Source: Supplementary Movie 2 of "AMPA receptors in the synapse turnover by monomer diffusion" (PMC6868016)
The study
The authors use single-molecule fluorescence imaging to follow tagged AMPA-type glutamate receptor subunits (GluA1, GluA2) in the plasma membrane of HEK293 cells and cultured mouse hippocampal neurons, and examine their assembly state and movement.

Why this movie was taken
It shows GluA1 in a neuron. A primary mouse hippocampal neuron (embryonic day 16, C57BL/6J; the related figure is at 13 days in vitro) expresses Halo7-GluA1 labelled with the dye ATTO594 (magenta spots). GAP-43-Venus (green) marks the dendritic shaft. Unlabelled endogenous AMPA receptor subunits are also present and are not visible. Single panel, two colours merged, imaged on a TIRF microscope. Recorded at video rate (33 ms per frame) and replayed 30-fold slower than real time, so each recorded image is repeated over many file frames. No clock is printed. Scale bar 1 µm. Arrowheads and words are added by the authors; in the related figure, magenta arrowheads mark Halo7-GluA1 spots.

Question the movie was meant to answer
How do individual GluA1 spots in the dendritic-shaft membrane behave over time, in position and relative to one another?

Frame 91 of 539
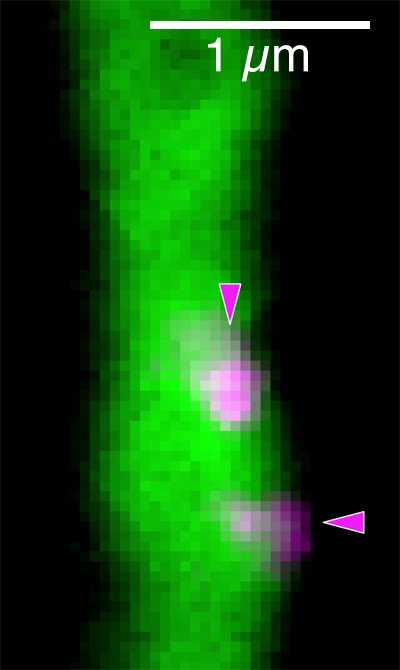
This dendrite of a hippocampal neuron carries AMPA receptors in its plasma membrane, the glutamate-gated channels that drive most fast excitatory transmission. A working channel is known to be a tetramer of GluA subunits, often GluA1 with GluA2. Receptors outside synapses diffuse laterally in the membrane and can be captured at postsynaptic scaffolds, so shaft receptors can supply synapses. The movie asks whether GluA1 here stays in fixed assemblies or whether its units wander, meet and separate from one frame to the next.

At this moment the shaft, outlined by membrane-anchored GAP-43-Venus and a little under 1 µm wide, holds two separate Halo7-GluA1 signals roughly 0.6 µm apart along one flank. The upper one is bright and compact with a fainter extension up the shaft; the lower one is dimmer and drawn out across the dendrite's edge. Those uneven shapes could come from movement during the exposure or from two molecules closer together than light can resolve, and one frame cannot separate these. Nor does brightness alone give subunit number: each spot may be a lone GluA1 or part of a larger receptor, because endogenous, unlabelled partners are invisible. The two signals are clearly distinct now, giving a starting point for following their paths.

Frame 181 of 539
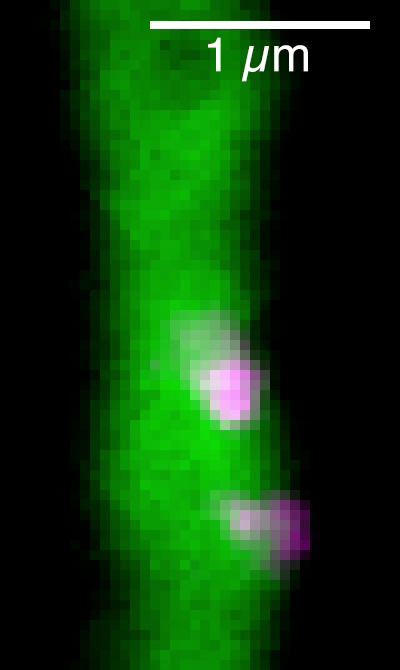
The Halo7-GluA1 signals show no detectable movement, meeting or separation. Both keep their positions and even their faint internal pattern, almost detail for detail. Two separate exposures of single dye molecules would differ through photon noise alone, so this is one recorded image held on replay while the authors' arrowheads were shown. The interval therefore cannot be taken as evidence that GluA1 is anchored in the shaft. The GAP-43-Venus signal dims by about 16% in a single step, in nearly the same proportion in dim and bright membrane and just as the arrowheads vanish, so this is a display change rather than loss of reporter or movement of the dendrite.

The lower GluA1 signal does look more like two lobes about 0.2 µm apart, one over the shaft and one at its edge, than an even smear. Two neighbouring GluA1-containing units could produce this, as could one unit that shifted during the exposure. If they are separate units, they should move independently once the recording advances.

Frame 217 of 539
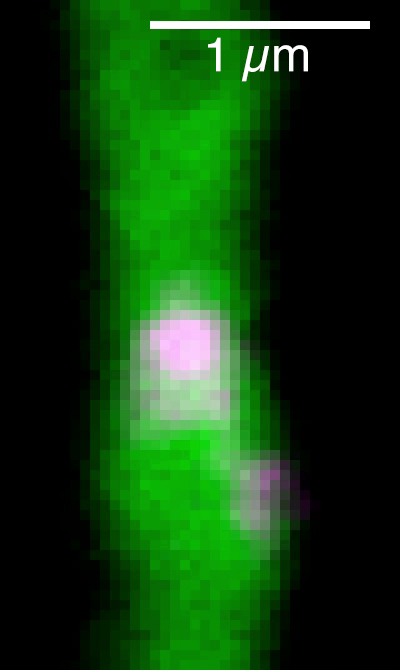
The GluA1 units move within the shaft membrane, supporting the idea of a held image: earlier stillness was replay, not anchoring. The core of the bright unit is now about 0.3 µm away, up the shaft and inward from its flank. If this is one 33 ms step, it corresponds to roughly 0.6 µm²/s, compatible with free lateral diffusion, though one step cannot establish a diffusion coefficient. The GAP-43-Venus pattern is unchanged down to its grain, so it is a single reference image and cannot show whether the dendrite itself shifted.

The dimmer GluA1 signal shifts only about 0.15 µm up the shaft and stays at the edge, widening the gap to about 0.75 µm. Unequal movement of the two signals argues against drift of the whole dendrite as the only cause. The two lobes of the dimmer one have given way to a single patch, which could reflect overlapping units, motion blur or fluctuating dye emission.

A broad, faint GluA1 lobe now trails the bright unit back down the shaft. The summed light of unit and lobe is about twice that of the bright unit before, and blur alone only redistributes light. A second labelled unit nearby, or a change in dye emission, is therefore more likely to contribute; this image cannot show whether two units are bound.

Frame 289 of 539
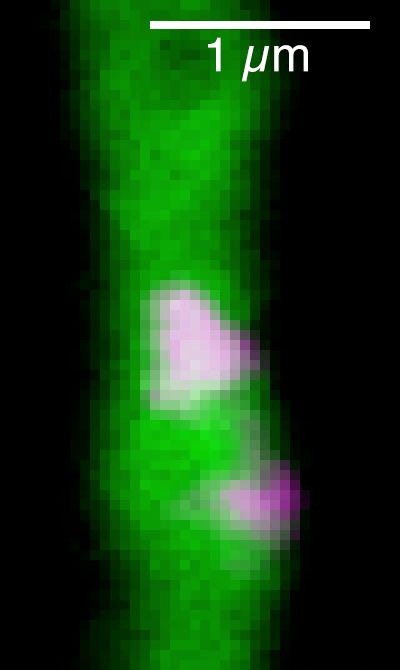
The two GluA1 signals keep wandering within short stretches of the shaft membrane without merging. The upper one first stays compact and shifts under 0.1 µm, far less than its earlier jump, then spreads into a three-armed patch reaching toward the flank. The lower one slips about 0.15 µm up the edge while faint, bringing the gap down to about 0.6 µm, then returns and brightens, leaving a gap of roughly 0.7 µm. A faint GluA1 bridge runs between them along the flank, probably from excursions or blur during the exposure. Back-and-forth movement suits diffusion, perhaps transiently confined, better than directed transport. The two move up and then back in the same sense, but by clearly different amounts, so drift of the dendrite cannot be the whole explanation.

The lobe trailing the upper unit was gone while that unit was compact, which argues against a stable neighbour. The new patch could be one unit darting about during an exposure, or two or more close together; separation into distinct spots would favour the latter.

The lower signal's total light nearly doubles and the upper one's rises by about half. Less blur would concentrate light without adding it, so dye fluctuation, a deeper position in the evanescent field or added labelled units fit better. Swings this large in unmerged spots mean brightness is a poor count of GluA1 here.

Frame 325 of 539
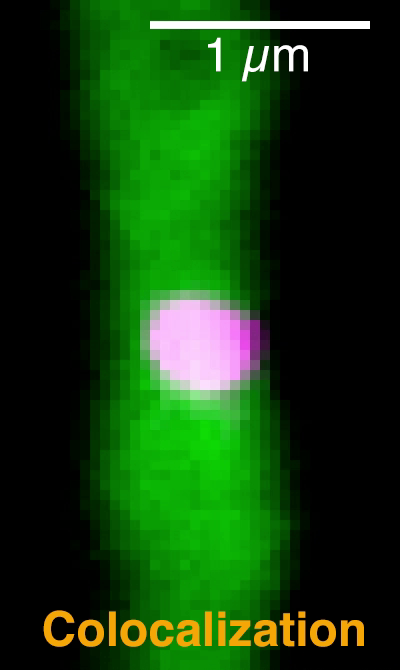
The two GluA1 signals have apparently come together: the lower position at the dendrite's edge is now empty, and a single, much brighter Halo7-GluA1 spot lies within about 0.05 µm of the upper unit's former place. The authors label this colocalization. The spot covers about the same area as the upper patch did but is bright enough to saturate the display, so reduced blur of one unit is a weak explanation. Its total light is at least 15% above the upper patch alone and no more than the two signals together, as far as the clipped display shows, which fits combined emission without proving it. A faint extension up the flank from the lower unit in the previous image may mark its route.

The lower unit would have had to cover about 0.7 µm between successive recorded images. If that is one 33 ms step it implies roughly 4 µm²/s, fast for a membrane receptor. So it may instead have blinked, bleached or left the evanescent field while the upper unit's emission rose. Bleaching just then would be a coincidence, since ATTO594 lasted about 3 s on average in similar single-molecule imaging in another cell type (PMC5913388).

Even a true meeting places the units only within the resolution limit, some 0.2 µm, far larger than a receptor. Binding would be supported if they stayed and moved together; separation into two spots would support a meeting over bleaching.

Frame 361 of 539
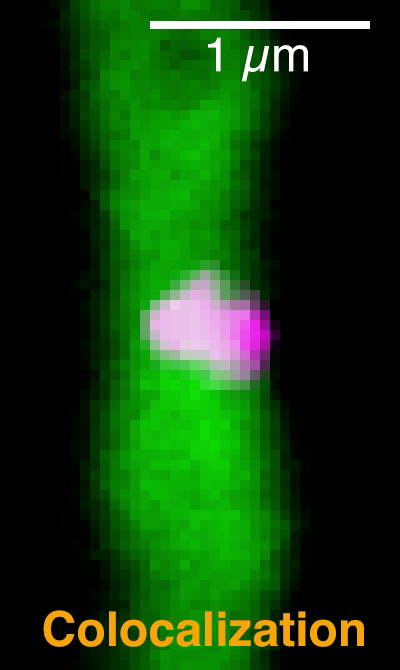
The GluA1 signal stays together as one connected patch, moving less than 0.1 µm up the shaft but spreading across it toward the flank. Its compact oval has become a slightly dimmer, irregular shape about 0.6 µm wide, with a body over the shaft, a lobe at the edge and a small upward point. Two GluA1-containing units jostling a few tenths of a micrometre apart would give this shape, and so would one unit moving during the exposure. The upper signal alone made a similar three-armed patch before the meeting, so shape does not settle it. The edge lobe stands out partly because little GAP-43-Venus lies beneath it.

The lower unit's old position remains empty, which fits a continuing encounter and makes a very brief blink less likely, but not bleaching or loss from the evanescent field. The authors still label colocalization. Persistence probably over only one further exposure is weak evidence for binding, and the spreading may be the start of separation.

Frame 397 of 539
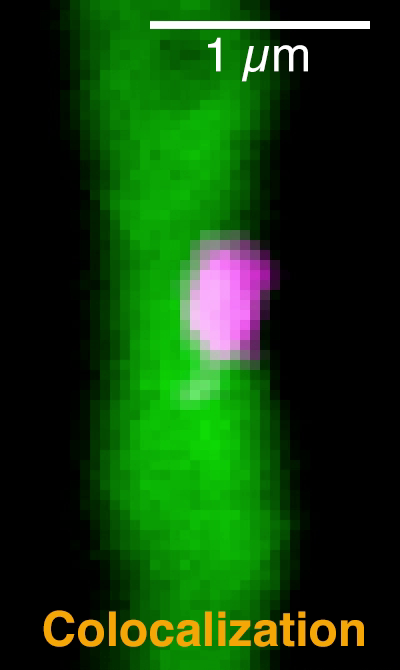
The GluA1 signal moves as one body, so the apparent meeting lasts and the spreading seen before was not yet a separation. Its centre shifts about 0.15 µm up the shaft and toward the flank. The patch regathers into a brighter oval about 0.6 µm long, now elongated along the dendrite rather than across it. Two GluA1-containing units held together, or lingering within the resolution limit while shifting around each other, would produce this shared step and change of orientation; so would one unit blurred along a new path.

The lower unit's old place is still empty, and joint displacement adds modest support for association. However, the encounter has probably spanned only a few 33 ms exposures, so chance proximity remains possible, as does loss of the lower dye.

A faint GluA1 tail reaches about 0.45 µm back down the shaft from the oval's centre. It is much dimmer than either original signal, so it is more likely a brief excursion during the exposure than a unit that has left.

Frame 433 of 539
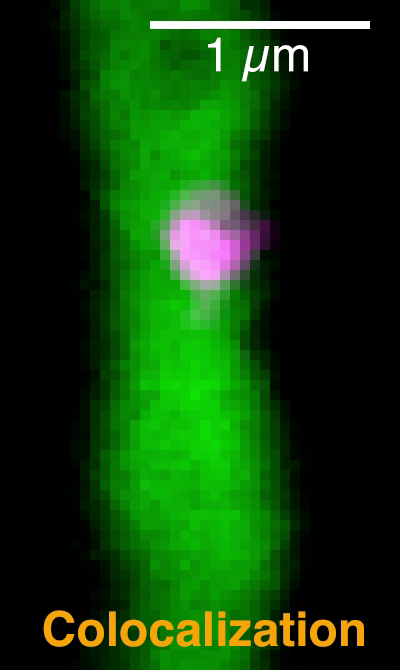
The GluA1 signal makes its largest step since the apparent meeting, about 0.28 µm up the shaft and slightly inward, and it still travels as one main body. Its previous position is empty, so no separate bright unit was left behind. If this is one 33 ms step, it again implies roughly 0.6 µm²/s, similar to the upper unit's early jump. That mobility does not rule out association: in simple lipid bilayers diffusion falls only weakly when proteins assemble (PMC6023006), although fences under a cell's plasma membrane may slow larger assemblies more. Three successive moves up the shaft are too few to indicate directed transport.

The long oval has contracted to a bright core about 0.35 µm across, with dimmer lobes toward the flank and up and down the shaft. The total GluA1 light falls by about a quarter, so the signal has lost light and not just gathered into a smaller area. Two tightly grouped GluA1 units could give this shape, but the dimming also fits a single unit, with the other dye dark, bleached or higher above the glass. The former tail position has cleared, favouring a brief excursion there over a settled unit. Renewed separation into two spots remains the decisive test.

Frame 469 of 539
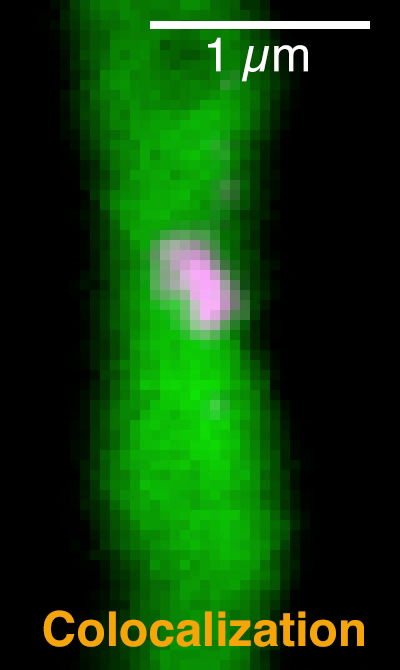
The GluA1 signal reverses, stepping about 0.2 µm back down the shaft as one body. This ends the run of upward moves and favours random lateral diffusion over directed transport. If it is one 33 ms step, it corresponds to roughly 0.3 µm²/s, in the range of the earlier moves.

The broad core has narrowed into an oblique streak about 0.45 µm long, brighter toward the flank and fainter at its inner, upper end. Two unequally bright GluA1 units lying side by side could produce this, as could one unit blurred along its path. No gap divides the streak. A row of faint GluA1 specks runs up the shaft to about 0.6 µm away, with another below; each carries under 2% of the streak's light, so they are either noise or a very brief excursion, not a settled unit.

The total light has fallen to about half of what it was when the signals met, close to that of the upper unit when it was alone and compact. The authors still label colocalization, now over five recorded images or about 0.17 s. Unbound molecules were found to overlap by chance for only about 19 ms in similar imaging (PMC5913388), so such persistence would favour transient binding if both dyes still emit. The dimming makes that condition doubtful: one unit may already be dark, higher above the glass or gone.

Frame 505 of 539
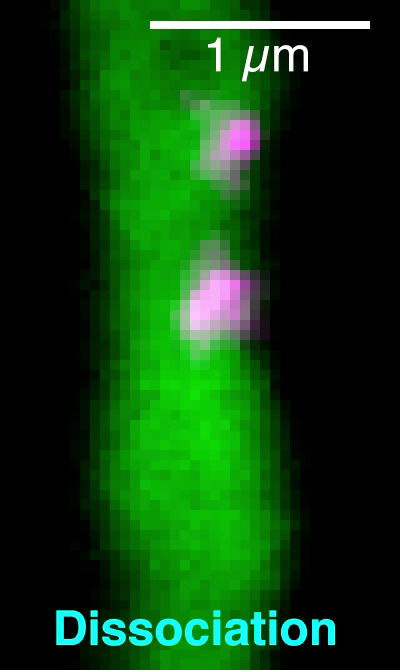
The GluA1 signal resolves into two. Where there was one streak there are now two distinct Halo7-GluA1 spots about 0.7 µm apart, which the authors label dissociation. The lower spot shifts only about 0.1 µm, while the other lies up the shaft near the dendrite's edge, where faint specks lay in the previous image. The authors' reading is that two GluA1-containing units stayed together for about five exposures, then parted by diffusion, which suits reversible, short-lived association better than a fixed assembly. Which original unit went up cannot be told.

The light does not divide as a simple split would require. The lower spot is about as bright in total as the whole streak was, and the upper spot adds roughly 60% more, with little of either image clipped by the display. So a unit that was dark or poorly excited at the end of the encounter may have lit up again, or a GluA1 may have newly arrived in view. Because unmerged spots here also swing nearly twofold in brightness, this does not rule out a true split.

The departing unit would have covered roughly 0.65 µm. If that took one 33 ms step, it implies about 3 µm²/s, fast for a membrane receptor. Without visible endogenous partners, even a true parting may be exchange of subunits or brief contact between larger assemblies.

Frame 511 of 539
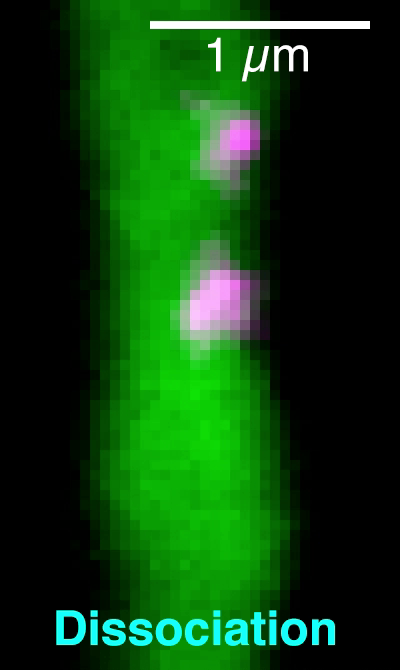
The two GluA1 signals do not visibly change: both Halo7-GluA1 spots keep their positions, their shapes and the gap of about 0.7 µm. Even their fine intensity pattern is the same, so this is the same 33 ms exposure still held on replay. The stillness therefore says nothing about whether either unit has been captured or slowed after parting.

The separation so far rests on one recorded image. That is enough to show two resolved GluA1 signals where there had been one patch, but not whether they stay apart, meet again, or whether the upper spot is the departed partner rather than a newly arrived or newly emitting unit. Transient association followed by diffusion apart remains the authors' reading, and only a further exposure could test it.

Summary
AMPA receptors are known to be assembled from four GluA subunits and to diffuse in the dendritic membrane, a mobile pool from which synapses can capture receptors. Here two Halo7-GluA1 units lie about 0.6 µm apart on a dendritic shaft. They are still only while the first image is held (frames 91–181). Once the recording advances they move by different amounts, the upper over the shaft and the lower near its edge, and stay 0.6–0.75 µm apart until frame 289.

By frame 325 the lower position is empty and one brighter spot lies near the upper unit. This combined signal persists through frame 469, five recorded images or about 0.17 s. It changes shape, drifts up the shaft, then reverses, as expected from diffusion rather than directed transport, and its total light falls to about half. At frame 505 two spots are resolved again, about 0.7 µm apart; frame 511 repeats that image. The ten recorded images cover roughly 0.3 s of real time.

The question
The movie answers the question partly. GluA1 spots are mobile in the shaft and move unequally while apart (frames 217–289). They then appear to meet, travel as one signal (325–469) and separate (505). Transient association followed by dissociation is the authors' reading and a reasonable one: chance overlaps of unbound molecules lasted only about 19 ms in similar imaging in another cell type, where dopamine D2 receptor dimers lasted 68 ms (PMC5913388).

The movie does not prove binding. The units are together only within the resolution limit, the approach and departure are single large jumps, and identities are lost during overlap. The light also fits imperfectly: by frame 469 the combined signal is no brighter than one unit, and the lower spot at frame 505 keeps all of that light while the upper spot adds more. Blinking, movement in the evanescent field or a newly arrived unit remains possible; bleaching is less likely in so short a time. One event gives no lifetime, and unseen endogenous subunits leave open subunit exchange or contact between whole receptors.

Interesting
First, the meeting and parting each require about 0.65–0.7 µm between successive images, implying 3–4 µm²/s against 0.3–0.6 for several other steps. GluA1 may switch mobility, perhaps as smaller assemblies, or the spots may be different molecules. Confidence is low; faster tracking with two dye colours would test this.

Second, the combined signal moves about as fast as the upper unit did alone, including a 0.28 µm step (frame 433). Association may therefore leave shaft receptors mobile rather than trapping them. But the signal had lost about a quarter of its light at that step, so it may then have held one emitting unit. Confidence is moderate that the signal moves, low that it contains two bound units. Comparing many paired and single tracks, with FRET to confirm contact, would test it.

Third, the lower unit stays within about 0.15 µm of one spot at the dendrite's edge until frame 289. This could be brief confinement by scaffold or cytoskeleton, or foreshortened movement on the curved side membrane; on tubes, flat projection lowers apparent diffusion by 25–50% (PMC3183067). Confidence is low; three-dimensional tracking with a PSD-95 or actin marker could distinguish these.

